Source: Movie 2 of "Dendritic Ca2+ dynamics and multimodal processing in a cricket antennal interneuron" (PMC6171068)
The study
The authors fill one large brain interneuron, DBNi1-2, of adult crickets (Gryllus bimaculatus) with a calcium indicator and image its dendrites in the exposed brain while stimulating touch receptors, strain receptors or the eyes.

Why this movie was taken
It concerns touch input from the flagellum, the long part of the antenna. Wire electrodes in the flagellum deliver brief electrical pulses at 8, 19 or 28 mm from its base. The indicator is Oregon Green 488 BAPTA-1 (brighter when calcium rises); the fingerlike dendrites are imaged by epifluorescence, acquired at 50 frames per second. The three panels appear to be grey fluorescence, an overlay, and a false-colour map of fluorescence change with a colour bar; this is inferred from the frames. The mm labels probably name stimulation sites, with the white circle marking the one in use, rather than naming the panels. A clock in seconds is printed and may restart for each site. Scale bar length and playback speed are not given. A title card comes first.

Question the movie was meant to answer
Where and when does calcium change in the dendrites when each site on the flagellum is stimulated?

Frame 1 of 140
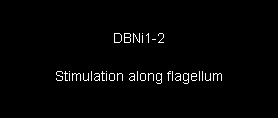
The system is DBNi1-2, a large descending interneuron in the cricket brain that carries antennal information toward the thoracic motor centres. Touch receptors along the flagellum send their axons down the antenna into the deutocerebrum, where the neuron's fingerlike dendrites collect their input. Insect mechanosensory afferents typically release acetylcholine, so a volley should depolarise the dendrites. Calcium could then enter locally, through synaptic receptors or voltage-gated channels, or more widely if spikes spread back into the arbor. Oregon Green 488 BAPTA-1 would report either as a rise in fluorescence, lagging the much faster electrical events, and pumps and buffers would later bring calcium down.

Pulses at 8, 19 and 28 mm recruit afferents from the base outward, although a pulse may also excite axons passing the electrode from farther out. In other insects, flagellar afferents project in an order that reflects their position on the antenna. If that order is carried onto this dendrite, each site should raise calcium most in a different branch; if inputs mix or spikes dominate, the patterns should overlap.

The dendrites' state is still unknown: this title card names the cell and the flagellar stimulation, but shows no neuron, so resting calcium cannot yet be judged.

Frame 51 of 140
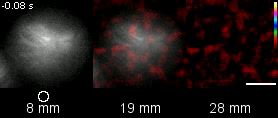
DBNi1-2 is at rest, with its dendrites apparently waiting for the first pulse: the clock reads -0.08 s, which probably counts down to stimulation at the marked 8 mm site, nearest the antennal base. The fingerlike branches fan out from a short, bright stretch of neurite where they seem to converge. Oregon Green 488 BAPTA-1 binds calcium tightly enough to glow at resting levels, so this brightness mostly reflects how much dye-filled cytoplasm lies in focus and does not mark a calcium hotspot. The haze around the branches is probably out-of-focus light from deeper parts of the arbor.

The fluorescence-change map holds only weak, scattered patches at the bottom of its scale. They do not follow the branches and occur equally where there is little dye, so they are best read as noise. No branch shows a resolvable calcium rise before the pulse, although small spontaneous synaptic signals could be hidden. This gives the baseline for judging the response to 8 mm stimulation.

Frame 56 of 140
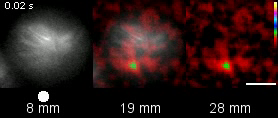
DBNi1-2 has received the 8 mm pulse and is probably on the point of admitting calcium in one restricted part of its dendrites. The site marker fills at 0.00 s, supporting the earlier reading of the clock, and at 0.02 s the Oregon Green 488 BAPTA-1 change map already shows a compact hotspot in the dim part of the arbor, well away from the bright neurite. The grey fluorescence at that spot has not yet risen above its pre-pulse scatter, however. The map averages neighbouring frames, so the hotspot probably borrows signal from just after this moment, and entry most likely begins between this frame and the next.

Afferents from the flagellar base probably synapse on branches near this spot. Conduction over a few millimetres plus a synaptic delay would take only part of the wait of more than 20 ms; dye kinetics, and a pulse delivered at any time while the marker is filled, could make up the rest. A spike spreading back through the arbor should raise calcium more evenly, so this restricted start favours local synaptic entry, though wider spread may follow.

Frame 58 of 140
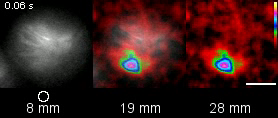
DBNi1-2 has admitted most of the calcium of this response in a single 20 ms step. At the 8 mm site the grey Oregon Green 488 BAPTA-1 signal is flat at 0.02 s, about 11% above rest at 0.04 s and about 13% at 0.06 s, so entry is abrupt and nearly complete within a frame or two. The map climbs more gradually, from just above noise to the upper part of its scale, because it averages neighbouring frames. A short burst of entry fits one synchronous afferent volley opening synaptic receptors or voltage-gated channels; a long train of late input is not needed.

The peak stays in place, so this is a local response and not a wave. The area around it widens with narrow extensions, which may be neighbouring branches or blurred light from a brightening source.

At the same frame the rest of the arbor steps up by only 1-2%, even on the side farthest from the hotspot. Such a weak, simultaneous rise could report spikes spreading into the dendrites, sparse input or scattered light. Because it is nearly ten times smaller than the local peak, local entry still dominates.

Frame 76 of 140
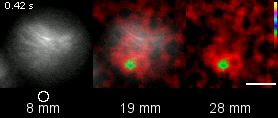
DBNi1-2 is now clearing calcium from the dendrites that responded to the 8 mm pulse. Oregon Green 488 BAPTA-1 stays near its peak until about 0.12 s, then falls to roughly the lower-middle of the scale by 0.36-0.42 s, which leaves about two fifths of the early rise still in place. Entry took a frame or two and the fall takes several tenths of a second, as expected if a brief burst is followed by slower removal. Membrane pumps and exchangers, uptake into stores and diffusion along the branches probably share this work; the dye itself binds calcium and likely prolongs the decay.

The peak fades in place and no comparable rise appears elsewhere, so calcium does not travel as a wave through the arbor. The shrinking area largely reflects falling amplitude, with weaker margins dropping into noise first. The extensions seen at 0.06 s changed shape by 0.12 s, which weakens the idea that they marked separate branches.

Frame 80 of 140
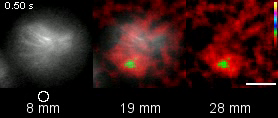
DBNi1-2 still holds about 40% of the calcium signal raised by the 8 mm pulse and is losing it only slowly: between 0.42 and 0.50 s the Oregon Green 488 BAPTA-1 signal at the responding site loses its slightly higher centre but drops little further. The remnant has not moved, and no new pulse is marked. A quicker fall followed by this near-plateau is consistent with a slow tail in which extrusion weakens as calcium nears rest and ions are released from buffers and dye. Weak continuing synaptic input could also slow the fall, and the frames cannot separate these.

A broad, weak elevation persists around the remnant. Calcium diffusing into neighbouring dendrites could contribute, but blurred light from the same source is as likely. Faint streaks near the brighter branches stay at the noise level, so they are not evidence of a second response.

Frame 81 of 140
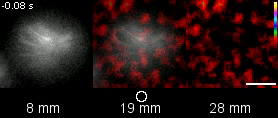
DBNi1-2 is back at rest and waiting for a new test: the clock has jumped from 0.50 s to -0.08 s and the open marker now sits at 19 mm, so stimulation is about to move to mid-flagellum. The 8 mm remnant did not suddenly clear. A separate recording has begun, and the missing stretch between trials hides the end of that decay. The same branches still converge on the bright neurite, so the coming response can be compared by position.

Oregon Green 488 BAPTA-1 shows only scattered noise, including where the 8 mm response peaked. Because the change map is probably referenced to each trial's own baseline, it cannot prove that absolute calcium is fully restored.

If flagellar afferents are mapped in order, 19 mm input should raise calcium in a shifted set of branches. The extra 11 mm of axonal conduction probably costs only several milliseconds, less than one 20 ms frame, so position should be more informative than latency.

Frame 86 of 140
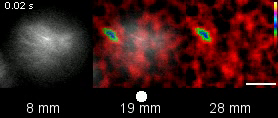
DBNi1-2 has received the 19 mm pulse and is about to answer it in a narrow zone near the outer ends of its fingerlike branches. By 0.02 s the Oregon Green 488 BAPTA-1 map shows an elongated hotspot there, roughly parallel to the nearby fingers, as expected if mid-flagellar afferents excite one branch or a few neighbours. As in the 8 mm trial, the grey signal underneath has not clearly left its pre-pulse scatter, so the hotspot is probably drawn back in time by averaging of neighbouring frames. The place of the response is secure; its start is probably just after this frame.

The 8 mm response lay in a different, dimmer region, so input from mid-flagellum probably contacts other branches, early support for an ordered map. Onset falls in the same frame interval as at 8 mm, so conduction delay is unresolved. The weak rise elsewhere is not yet distinguishable from noise.

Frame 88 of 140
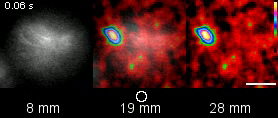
DBNi1-2 has admitted most of its calcium at the 19 mm site within one frame: the grey Oregon Green 488 BAPTA-1 signal steps to about 13% above rest at 0.04 s and reaches about 16% by 0.06 s, when the map nears the top of its scale. The onset falls in the same 20 ms interval as at 8 mm, so the extra flagellar distance adds no resolvable delay. The peak stays in place while its edges widen, so one branch or a small neighbouring group holds the calcium, with some blur from a brightening source.

A second, much weaker rise of about 2% appears across the arbor in the same step, as it did after the 8 mm pulse. Its sudden start argues against slow drift, and the tissue is not moving. Spikes spreading back into the dendrites could cause it, as could sparse synaptic input elsewhere or scattered light.

One small spot within this rise lies at the place driven from 8 mm. Weak shared input there is possible, though the spot is only just above noise. The dominant signal remains local.

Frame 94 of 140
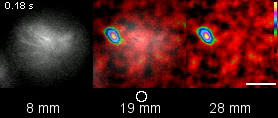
DBNi1-2 has passed its calcium peak for 19 mm input and begun to clear the ion from the responding dendrites. The Oregon Green 488 BAPTA-1 map is at the top of its scale from about 0.06 s, which hides the exact peak; the grey signal is highest at about 0.06-0.10 s, roughly 17% above rest, and has fallen to about three quarters of that by 0.18 s. Entry has therefore probably dropped below removal by pumps, buffers and diffusion.

The peak stays near the outer ends of the same fingers, and the zone keeps its length along them while narrowing. Calcium thus seems confined to one or a few branches, without a wave toward the bright neurite.

The weak rise across the arbor persists at about 2%. Most of its brighter spots are short-lived and look like smoothed noise. One is different: it stays from about 0.06 to 0.12 s at the place driven from 8 mm, where the grey signal averages about 4%, roughly twice the surrounding rise. Axons from mid-flagellum may therefore give weak input there too, although the excess is close to noise.

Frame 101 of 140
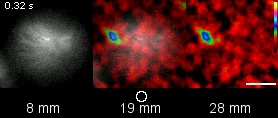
DBNi1-2 continues to clear the calcium admitted at the 19 mm site, with no sign of renewed entry. The Oregon Green 488 BAPTA-1 core drops from near the top of the scale at 0.18 s to about the middle by 0.32 s. The fall has a time constant of about 0.3 s, similar to the 8 mm decay, so the two dendritic regions probably share similar pumps, buffering and dye load.

The peak fades in place and the zone stays elongated along the fingers. If diffusion along the branch dominated, the signal should flatten and lengthen as it fell. Instead its length hardly changes while its amplitude falls, which favours local removal. The faint tails at its ends by 0.32 s are too close to noise to show spread.

The weak rise across the arbor has dimmed only a little. It outlasts the pulse by tenths of a second, as a small calcium signal or light scattered from the bright zone would; the tissue itself has not shifted.

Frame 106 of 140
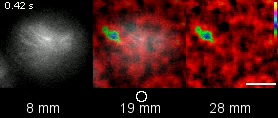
DBNi1-2 is still lowering calcium at the 19 mm site. The Oregon Green 488 BAPTA-1 core seems to pause near mid-scale from 0.32 to 0.40 s, with a slight brightening around 0.36-0.38 s, then shrinks to a small patch by 0.42 s. The brightening comes mainly from one high frame that the map's averaging spreads to its neighbours, so the pause is not good evidence for a slower phase or for renewed entry; a steady decline with a time constant of about 0.3 s describes the fall as well. Pumps, exchangers and buffers probably go on removing calcium as before.

The core stays in the same fingers, while a low-level extension along the finger axis, away from the bright neurite, persists for several frames. Diffusion within the branch could produce it, but smoothing can also preserve a noise patch for that long. The opposite tail has faded into the surrounding noise. Elsewhere the weak patches shift without following branches, so they mark no second site at this stage.

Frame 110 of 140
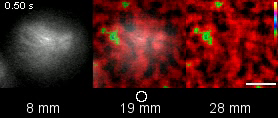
DBNi1-2 has cleared most, but not all, of the calcium at the 19 mm dendritic site: about a third of the early signal remains in the last tenth of a second before the trial ends at 0.50 s. The Oregon Green 488 BAPTA-1 core fades from near mid-scale at 0.42 s to the lower part of the scale by 0.46 s, then levels off. Its slight widening at 0.50 s is no stronger than isolated spots that appear beyond the arbor, so it is not evidence of renewed entry. About 40% of the 8 mm response lasted as long, so both regions probably share slow extrusion and release from buffers and dye.

The remnant keeps its place near the outer ends of the fingers. The extension away from the bright neurite breaks up, nearly vanishes and partly returns, so it flickers like noise and does not establish diffusion along the branch. Most calcium was therefore probably removed near where it entered, though spread too weak to resolve remains possible.

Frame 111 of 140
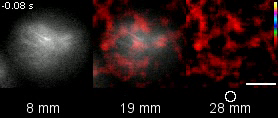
DBNi1-2 is back at rest before its third test: the clock has jumped from 0.50 s to -0.08 s and the open marker sits at 28 mm, the outermost site. The 19 mm remnant is gone because a separate trial has begun, so its final clearance was not seen. Oregon Green 488 BAPTA-1 shows only low, patchy noise, and the same branches still converge on the bright neurite.

Late in the 19 mm trial nearly the whole arbor still sat 1-2% above this level. That elevation began in one step with the response and declined slowly, so it is better explained by a small widespread calcium signal or scattered light than by slow drift.

The first two sites drove different dendritic regions, and the 8 mm pulse raised no comparable signal at the 19 mm site. It therefore probably recruited few axons passing from farther out. In the other direction, the 19 mm pulse may have weakly raised calcium at the 8 mm site. If the map is ordered, 28 mm input should shift calcium entry again; strong overlap would suggest converging afferents.

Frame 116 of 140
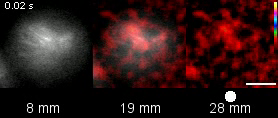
DBNi1-2 has received the 28 mm pulse, but no calcium rise can yet be resolved in its dendrites. The marker fills at 0.00 s, and at 0.02 s the Oregon Green 488 BAPTA-1 map shows a weak band around the bright neurite and the adjoining fingers. The grey signal beneath it is still within its pre-pulse scatter, and the band is no stronger than some pre-pulse patches, so it is probably the edge of a coming response drawn back by frame averaging. The equally strong patch at the field edge predates the pulse and is not part of the response.

At this delay the two earlier trials also showed no rise in the grey signal, only a map hotspot produced the same way. The fainter map at 28 mm therefore points to weaker input, perhaps from fewer afferents, and gives no evidence of later arrival. A few extra milliseconds of conduction could be hidden within one frame. A local peak growing from here would favour synaptic entry over spikes spreading through the arbor.

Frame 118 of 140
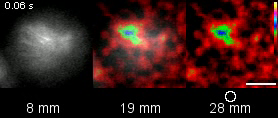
DBNi1-2 is now clearly responding to the 28 mm pulse, with calcium rising in a compact group of fingers beside the point where the branches converge. The grey Oregon Green 488 BAPTA-1 signal steps up by about 5% at 0.04 s, already its full height, and the map core reaches about mid-scale by 0.06 s. This is the same frame in which the 8 and 19 mm responses began, so the longer path costs less than the 20 ms sampling can show. The step is about a third to a half of the earlier ones, so distal input is probably weaker here, or blurred light from resting branches dilutes it.

The core stays nearly in place, and the local peak favours synaptic entry over a spike filling the arbor. A narrower tail toward the bright neurite rises almost as much at the same time, so an adjoining branch probably admits calcium too; diffusion from the core would lag.

This core lies closer to the neurite than the earlier responses, suggesting that distal afferents drive another dendritic region, though partial overlap remains possible. A faint spot on a side branch is not a second response: that branch also brightened by about 2% in the earlier trials.

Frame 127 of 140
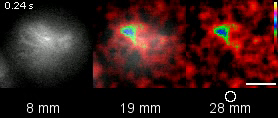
DBNi1-2 has stopped gaining calcium at the 28 mm site, but the core fingers have hardly begun to clear it. The Oregon Green 488 BAPTA-1 map is broadest at about 0.08-0.12 s and its margins then recede, yet the core still sits near mid-scale at 0.24 s and its grey signal stays at about 4-5% throughout. The 19 mm site had lost about a quarter of its larger signal by 0.18 s. Distal afferents may arrive more spread out in time and prolong entry, or these fingers may extrude calcium more slowly; the frames cannot separate these.

The core flickers in shape but stays in the same fingers. The tail toward the bright neurite fades first, thinning and breaking up by 0.24 s, so calcium retreats from the convergence point and no wave follows. The faster fall there also suggests that removal differs along the branch, though the tail is close to noise. The faint side-branch spot adds no evidence of a second input, because the rise there is no larger than in the earlier trials.

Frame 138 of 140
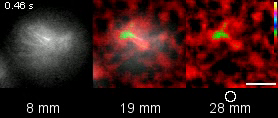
DBNi1-2 is now clearing calcium from the 28 mm site, but slowly. The Oregon Green 488 BAPTA-1 core slips from near mid-scale at 0.24 s to a weaker patch by 0.38 s, then mostly changes shape through 0.46 s. Its slight regrowth at the end is within the flicker, so it does not indicate renewed entry.

About two thirds of the early signal is still present, against a third to two fifths at the other sites at this delay, although in absolute terms the 28 mm change is no larger. Prolonged distal input could keep calcium up. Thicker branches with less membrane per volume for extrusion could do the same, and the response does lie close to the bright neurite.

The core stays in the same finger group, while the tail toward the neurite has largely faded. A weak spot beside the neurite comes and goes at the noise level, so it does not show calcium entering or spreading there. The side branch has returned to the level of the rest of the arbor.

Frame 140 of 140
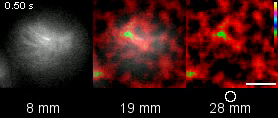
DBNi1-2 is still removing calcium from the fingers driven by the 28 mm pulse, and the recording ends before they reach baseline. The Oregon Green 488 BAPTA-1 core shrinks between 0.46 and 0.50 s without moving. A patch almost as strong appears at the dim field edge, away from the arbor, so only the core's fixed position and steady history mark it as a remnant. About two thirds of the early signal survives, so clearance looks slower than at 8 or 19 mm, although this rests on one small response.

Across the three trials, each site raised calcium mainly in a different dendritic region. All three rose abruptly between the 0.02 and 0.04 s frames, and the signals then declined in place over several tenths of a second without full recovery. A rise of 1-2% accompanied each across the arbor. This supports position-dependent afferent input with mostly local calcium entry, perhaps with a weak shared component. Such separation could let the neuron process touch by location, though single displayed trials cannot establish a continuous map or exclude weak overlap.

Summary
DBNi1-2 gathers flagellar touch input on fingerlike dendrites in the cricket brain. Afferent volleys probably depolarise these branches and admit calcium, reported by Oregon Green 488 BAPTA-1. The movie shows three separate trials, each from -0.08 to 0.50 s.

In every trial the grey signal is flat at 0.02 s and steps up at 0.04 s, close to its full height; the hotspots that the change map shows at 0.02 s come from averaging neighbouring frames. With 8 mm stimulation the step is about 11-13%, in a dim dendritic region away from the bright neurite, and about 40% of it remains near 0.50 s. With 19 mm stimulation it reaches about 17%, near the outer ends of other fingers, saturates the map and falls to about a third. With 28 mm stimulation it is about 5%, in fingers nearer the neurite, holds until about 0.24 s and still keeps about two thirds.

Each peak stays in place and no wave crosses the arbor. This favours local synaptic entry followed by removal through pumps, buffers and diffusion, although the movie identifies none of these mechanisms directly. A rise of 1-2% accompanies each response across the arbor.

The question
The movie answers where clearly at the regional level, and when to within a frame. Each site raises calcium mainly in its own dendritic region: 8 mm away from the neurite (frames 57-80), 19 mm near the outer finger ends (frames 87-110), and 28 mm nearer the converging neurite (frames 117-140). Frames 60, 90 and 120 show the separation best. Calcium first rises between the 0.02 and 0.04 s frames at all three sites, peaks or levels off by about 0.1 s and declines over several tenths. Sampling every 20 ms hides conduction differences, so no order of arrival can be read. One displayed trial per site cannot establish repeatability, a continuous map or the absence of weak overlap.

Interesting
1. The response positions do not follow a straight line: the 28 mm region lies closer to the neurite than the 19 mm region. The afferent map may curve, or the arbor may fold in depth. The displacement is clear, its meaning uncertain. Stimulating many sites with volumetric imaging and tracing afferents to the dendrites would test this.

2. The 8 mm pulse raises no comparable calcium at the regions driven from 19 and 28 mm, although distal axons must pass the proximal electrode. The pulse may recruit mainly nearby afferents, or inhibition may suppress distal input. I am moderately sure of the absence. The 19 mm pulse, by contrast, may weakly raise calcium at the 8 mm region, but that excess is near noise. Recording the antennal nerve while varying current, then blocking inhibition, could separate these.

3. The weak arbor-wide rise starts in the same frame as each local response and lasts for tenths of a second, so drift and movement are poor explanations. It may report spikes spreading into the dendrites, sparse input or scattered light; I am fairly sure of the rise and unsure of its cause. Simultaneous intracellular recording, spikes evoked by injected current and repeated unstimulated trials would test it.

4. The 28 mm signal decays more slowly, relative to its size, than the other two. Prolonged distal input or slower extrusion in thicker branches could explain it. Confidence is moderate, because the response is small and shown once. Repeated trials, with spikes evoked by injected current as a common calcium load, would separate these.

